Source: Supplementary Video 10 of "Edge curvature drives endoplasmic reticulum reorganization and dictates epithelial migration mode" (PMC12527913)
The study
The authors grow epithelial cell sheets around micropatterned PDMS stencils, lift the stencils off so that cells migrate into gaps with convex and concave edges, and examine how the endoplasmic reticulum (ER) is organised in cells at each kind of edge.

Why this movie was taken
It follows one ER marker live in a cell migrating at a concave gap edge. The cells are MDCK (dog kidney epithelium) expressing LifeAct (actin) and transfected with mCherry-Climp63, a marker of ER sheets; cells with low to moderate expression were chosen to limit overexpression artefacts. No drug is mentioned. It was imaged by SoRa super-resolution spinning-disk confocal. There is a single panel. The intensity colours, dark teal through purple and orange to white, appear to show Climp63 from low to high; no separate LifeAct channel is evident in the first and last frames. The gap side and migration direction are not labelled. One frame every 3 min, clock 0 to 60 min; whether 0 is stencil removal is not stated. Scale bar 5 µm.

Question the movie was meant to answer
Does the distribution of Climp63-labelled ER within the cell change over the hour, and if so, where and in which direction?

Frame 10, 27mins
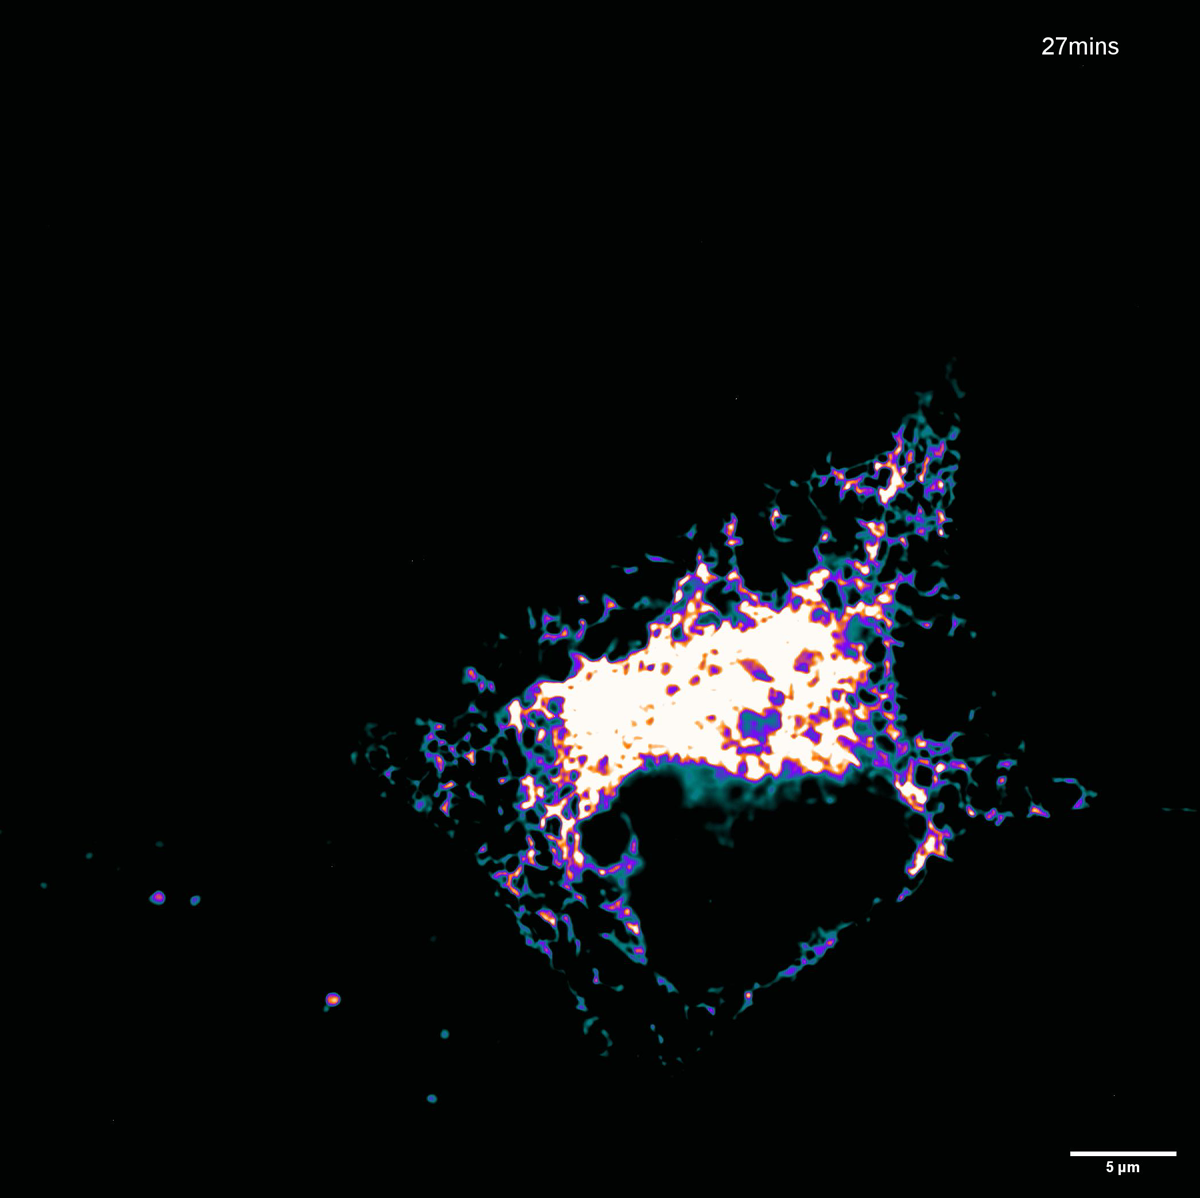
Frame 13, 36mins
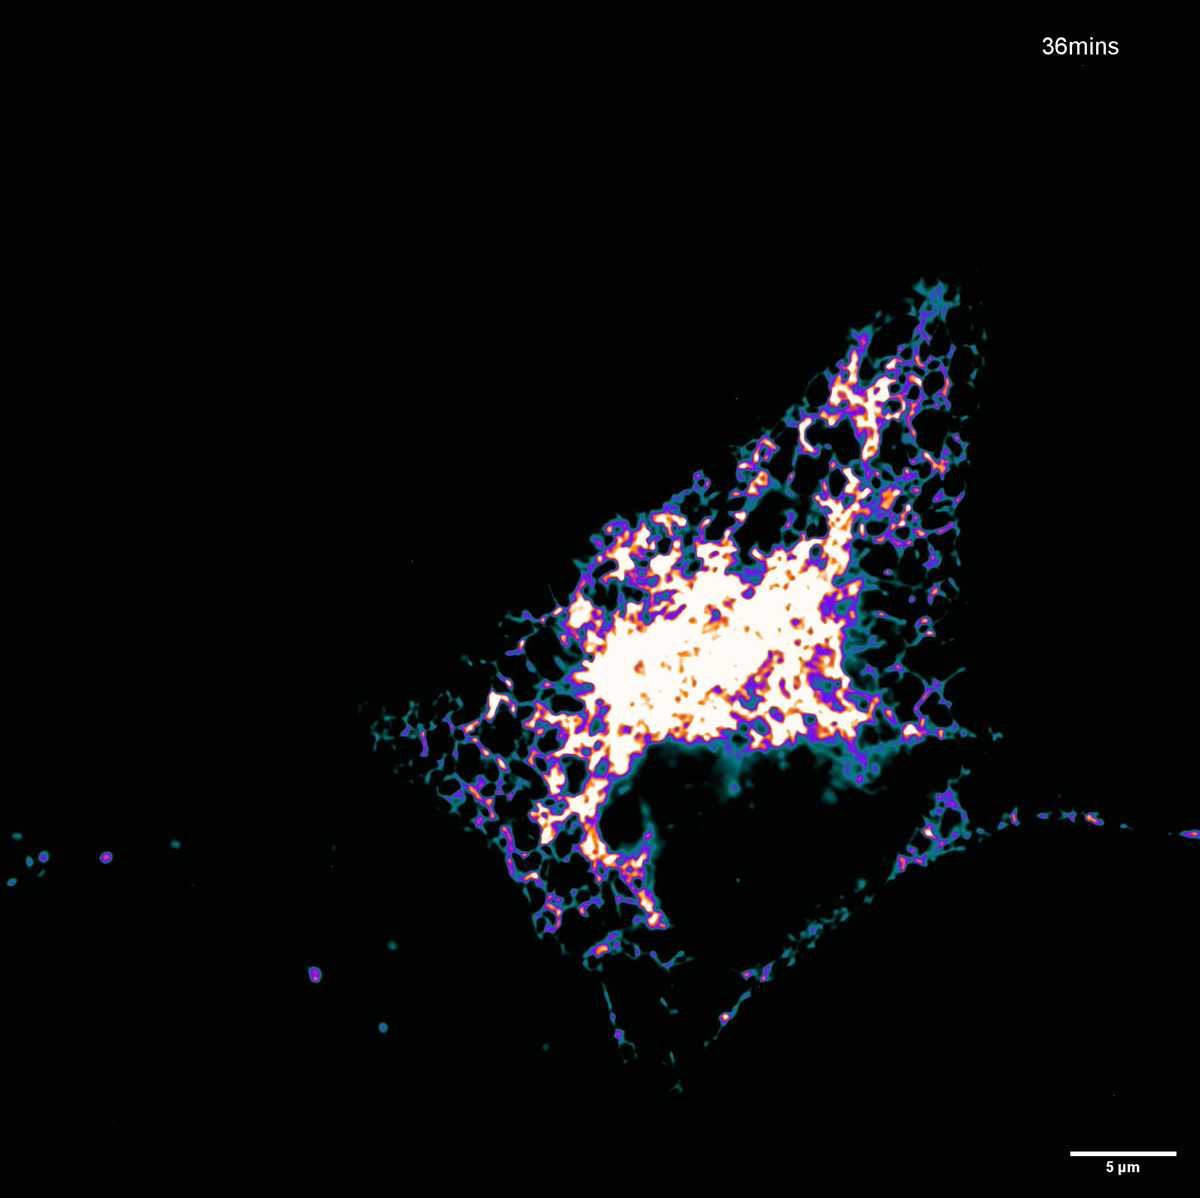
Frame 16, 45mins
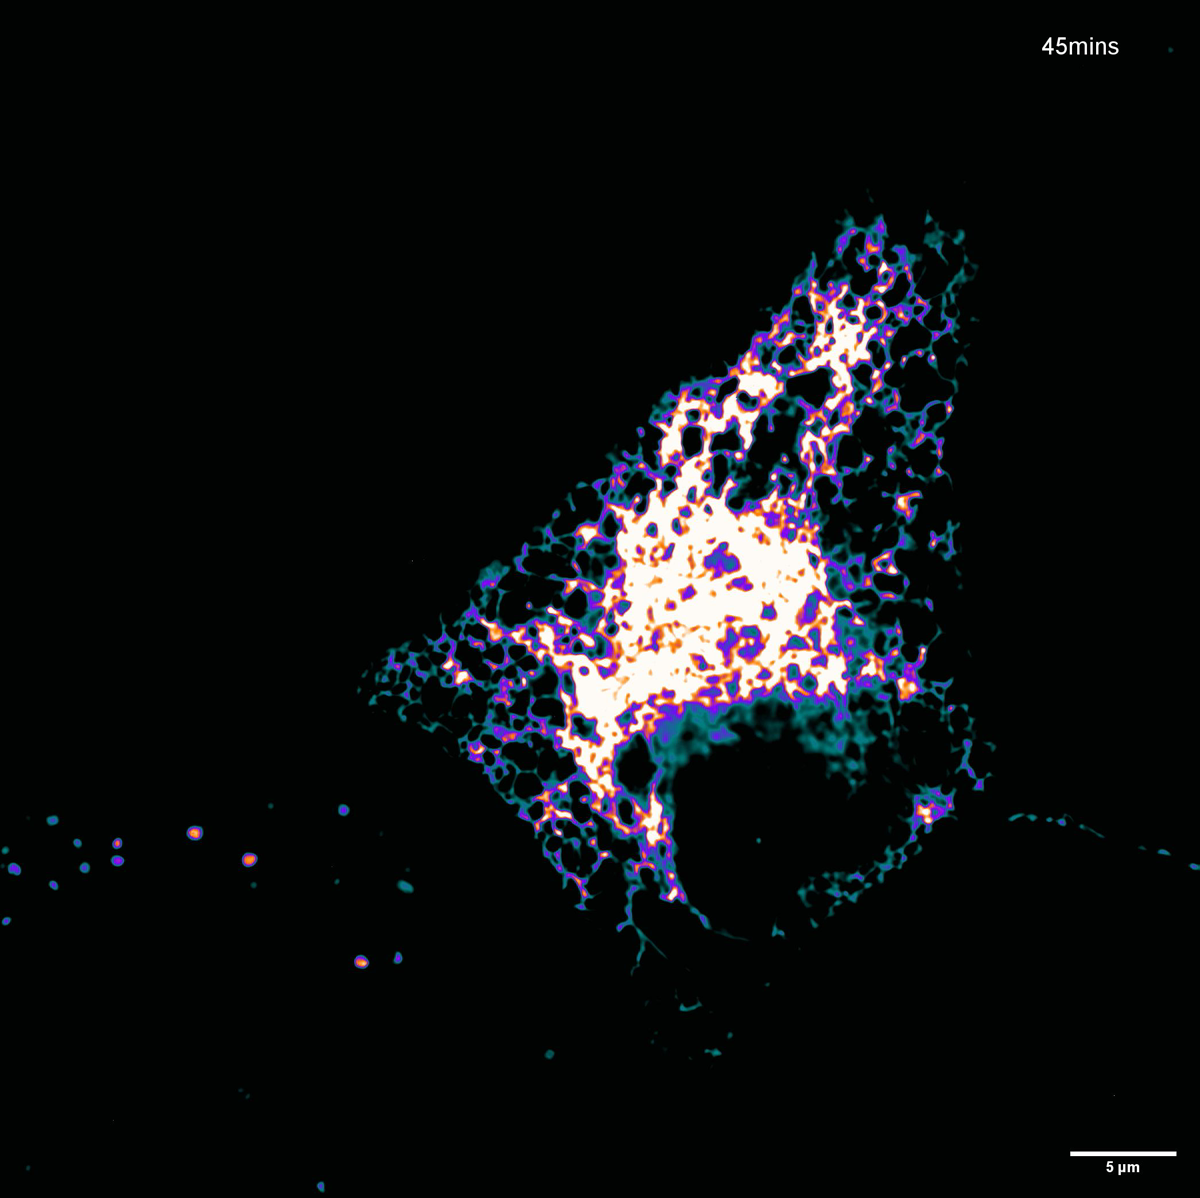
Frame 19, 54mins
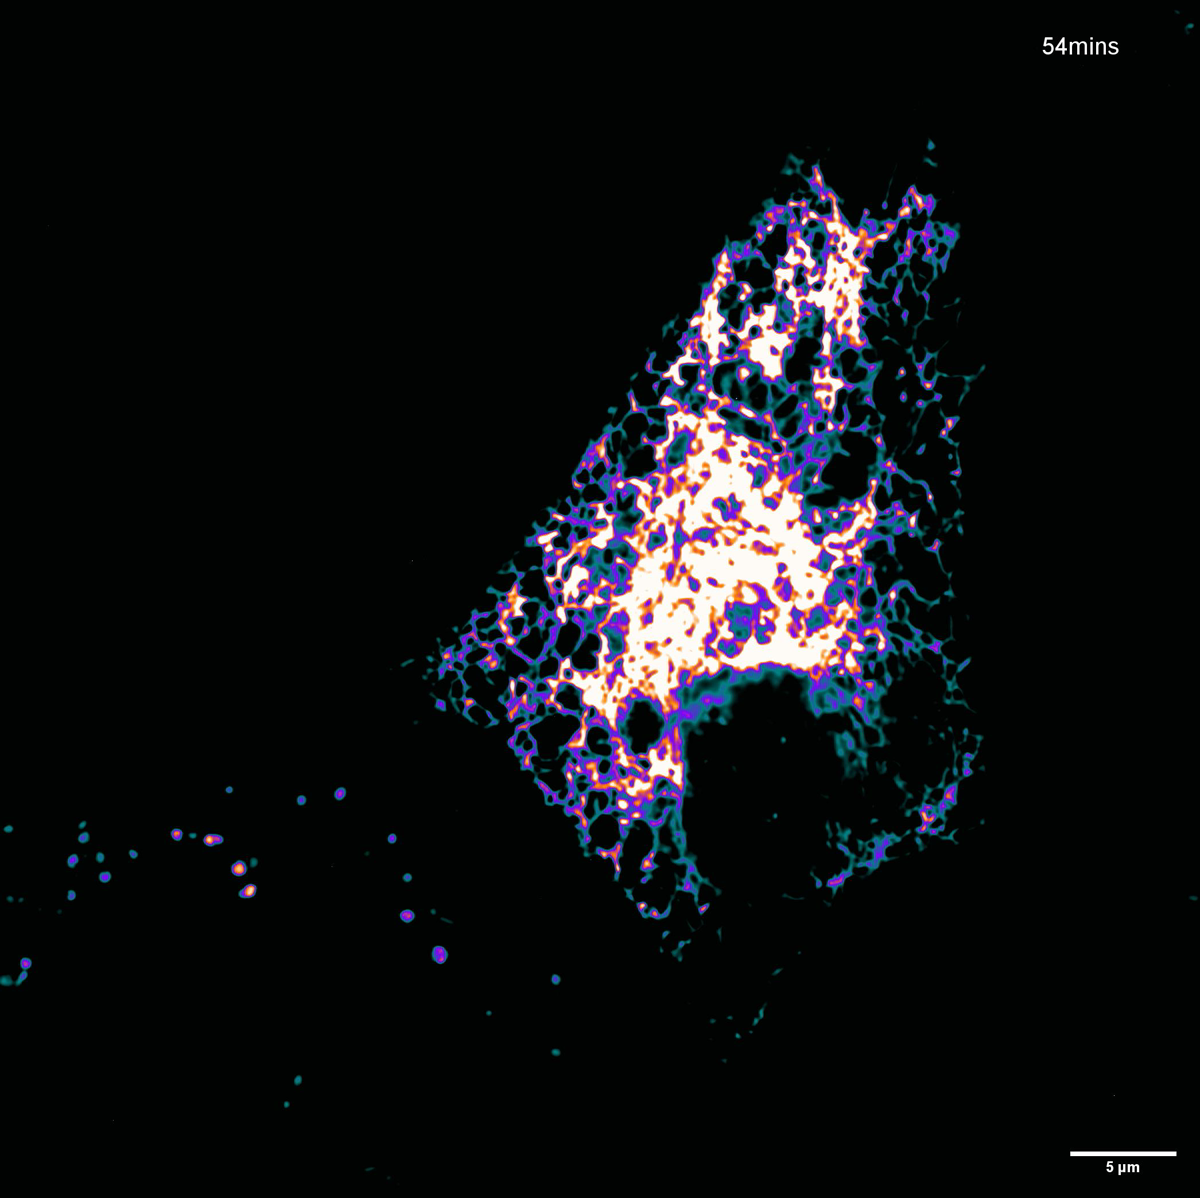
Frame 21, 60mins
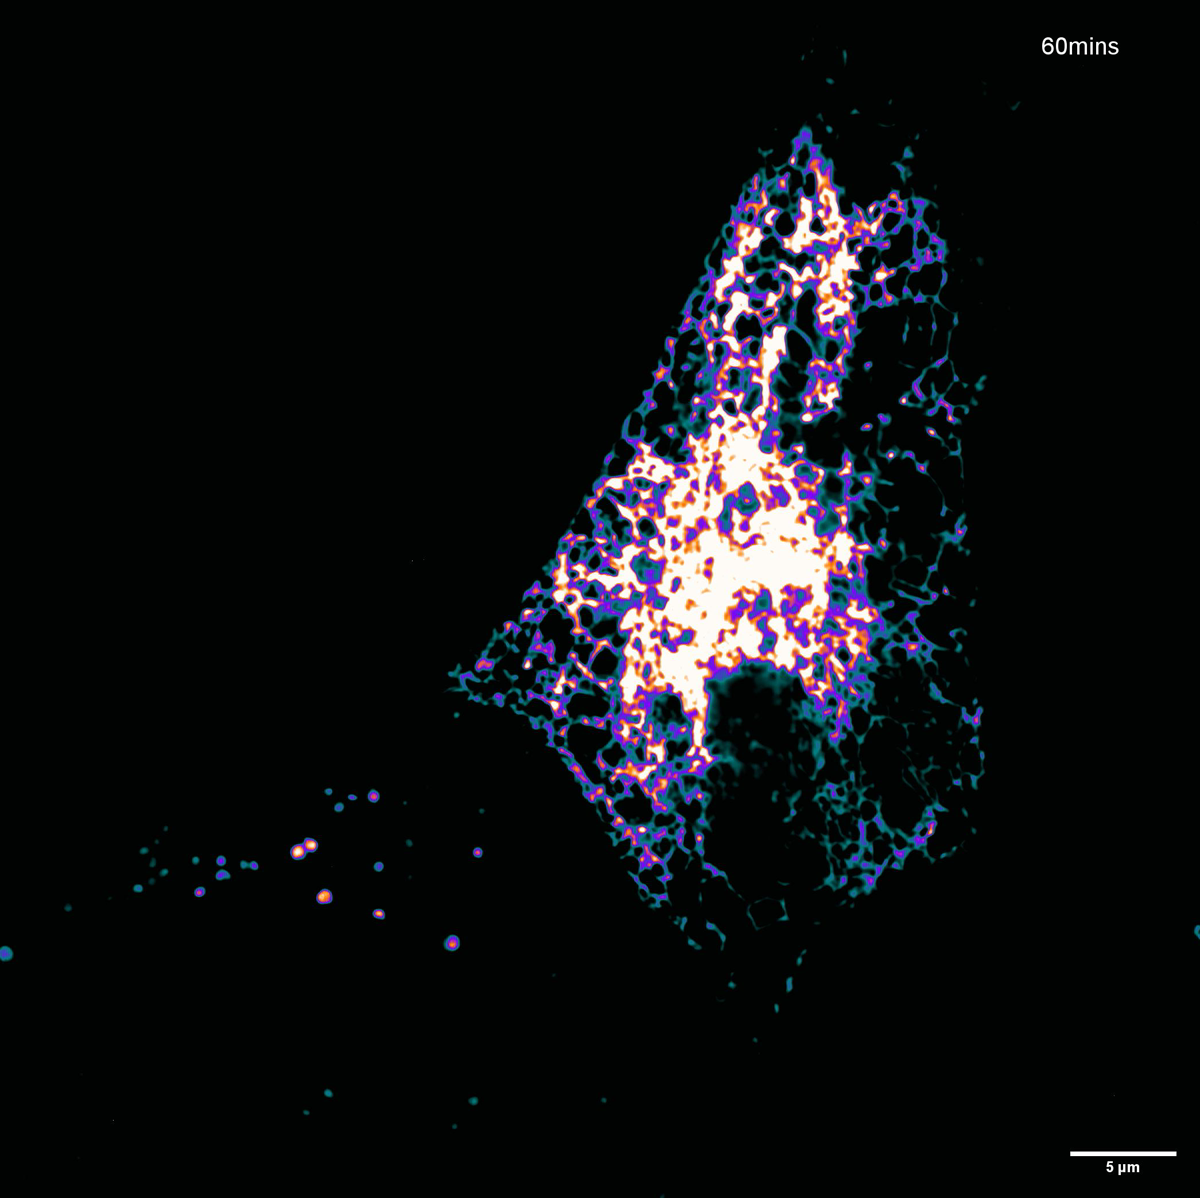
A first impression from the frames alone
A satellite pool of sheet-like ER rides with the front before any dense bridge reaches it. Seen: a bright patch remains near the corner at 21–30 min, after the original dense arm has broken up. Bright patches recur there through 36–51 min and end in the leading lobe at 60 min. The dense bridge from the block forms only at 42–45 min, opens by 51 min, and a narrow strand rejoins at 60 min. Inference: front sheets may be maintained or formed locally by a distal pool, with the block connecting to it intermittently, rather than flowing out of the block. That differs from a simple lag and catch-up of one sheet mass. Three-minute sampling cannot prove it is the same membrane throughout.

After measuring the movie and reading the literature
Detached ER patch near a migrating cell's front
In one migrating kidney cell, a small dense patch of endoplasmic reticulum enlarged near the front from about 36 minutes and stayed apart from the main mass by the nucleus, but one cell filmed every three minutes cannot show whether its membrane was made there or came from the main mass.

What cannot be settled comes first. Whether the front patch is supplied from the block or built locally needs photoactivation, faster imaging or a second ER marker. None is available for this one Climp63 cell; the authors tried dual labelling and their cells retracted.

The patch itself is real, but later than claimed. In all eight frames from 36 to 57 min a saturated patch sits near the leading corner, growing from 2.1 to about 4.2-4.6 µm² and splitting by 60 min. It lies 8-10.5 µm from the block core and 1.5-3.3 µm from the cell outline, and from 39 min it shifts by less than 1 µm per frame. 'Rides with the front' is fair for that period. At 21-33 min there are only fragments of 0.3-1.2 µm², no denser than other peripheral regions of the cell, and tracking through 33 min is close to the mirrored control.

The order is partly wrong. The block sends out a dense arm at 33-36 min, as the patch enlarges, and by 39 min the arm has broken into clusters. This favours some supply from the block, but weakly: the arm comes within 0.8 µm only at intensity cuts of 0.75 or below, and stays 3.6-5.8 µm away for the brightest signal. The later bridge is partial: the patch joins the block at half-scale intensity at 45 and 48 min only, and at 0.65 or above in none of 14 frames. The patch also gains area at 39-42 min while about 7 µm from the saturated block. My reading is mixed supply: patchy forward extension plus local packing of network, with local origin alone a live rival.

In a concave Sec61β cell (Video 8), two front patches enlarge and fuse while mostly separate from the central mass. A convex cell (Video 9) keeps one elongated block. That is one cell each, with another marker. Two confocal concave movies could not be tested.

The paper describes this movie as forward movement of Climp63 sheets, and says of concave edges that tubules accumulate at the periphery and form sheets while existing sheets also move forward. Both routes are therefore already proposed. Fig. 2h prints the front patches at 45 and 60 min without comment. Dense peripheral ER, as sheets or clustered tubules, is well known. What remains is a modest detail from one cell: the patch's separation, size and timing.

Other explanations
1. Distal pool made or maintained locally (first reader), about 25%. For: separation in 8 of 8 frames at 36-57 min, growth while apart, Video 8 front patches. Against: no trackable patch before 36 min, fragments no brighter than the cell's other periphery, block arm appears as growth starts.
2. Remnant of the 0-15 min arm, pinched off and re-expanded, about 10%. For: bright corner pieces at 12-15 min. Against: 0.61 µm² left at 18 min and no tracking through 33 min.
3. Thickness, focus or dense tubules read as sheet, about 10% as main cause. For: holes inside the patch, deconvolved display, clipped colours; no second ER marker or volume. Against: seen in 8 successive frames with nearby tubules resolved; authors' fixed-cell controls place Climp63 in sheets.
4. Climp63 overexpression as an added cause: not excluded; low-to-moderate cells were chosen, and Video 8 has front patches without it.

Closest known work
Nearest: PMC12527913 (the source, opened): same cell; reports forward sheet movement and local sheet formation from tubules at concave edges. Left as new: the detached patch, its size, separation and timing, in one Climp63 cell.
PMC6314542 (opened, passages): live STED, COS-7; peripheral sheets with nanoholes and clustered tubules, and cites Nixon-Abell 2016 on tubular matrices. Same: dense ER away from the nucleus is normal. Differs: not migrating, no patch followed with a front.
PMC9120458 (opened, passages): wound-edge fibroblasts; Climp63-dependent perinuclear ER accumulation. Differs: no front satellite in the passages read.
PMC6742417, PMC9844198, PMC3632088 (search abstracts only, not opened): Climp63 in peripheral tubule nanodomains; Climp63 acylation and sheets; ER-plasma membrane junctions appearing near the leading edge without sliding from the interior.

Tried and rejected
Automatic choice of the brightest forward patch jumped between patches; replaced by visually guided centres with same-size control discs. Following one patch from 21 to 60 min by template failed before 36 min. My first claim that the arm came 'within 0.78 µm' proved threshold-dependent (0.62-5.8 µm across cuts) and was narrowed. The quantile cut across movies is crude: display windows and markers differ. Mass balance not attempted (clipping). The search for actin/myosin 1c sheet persistence returned nothing relevant.

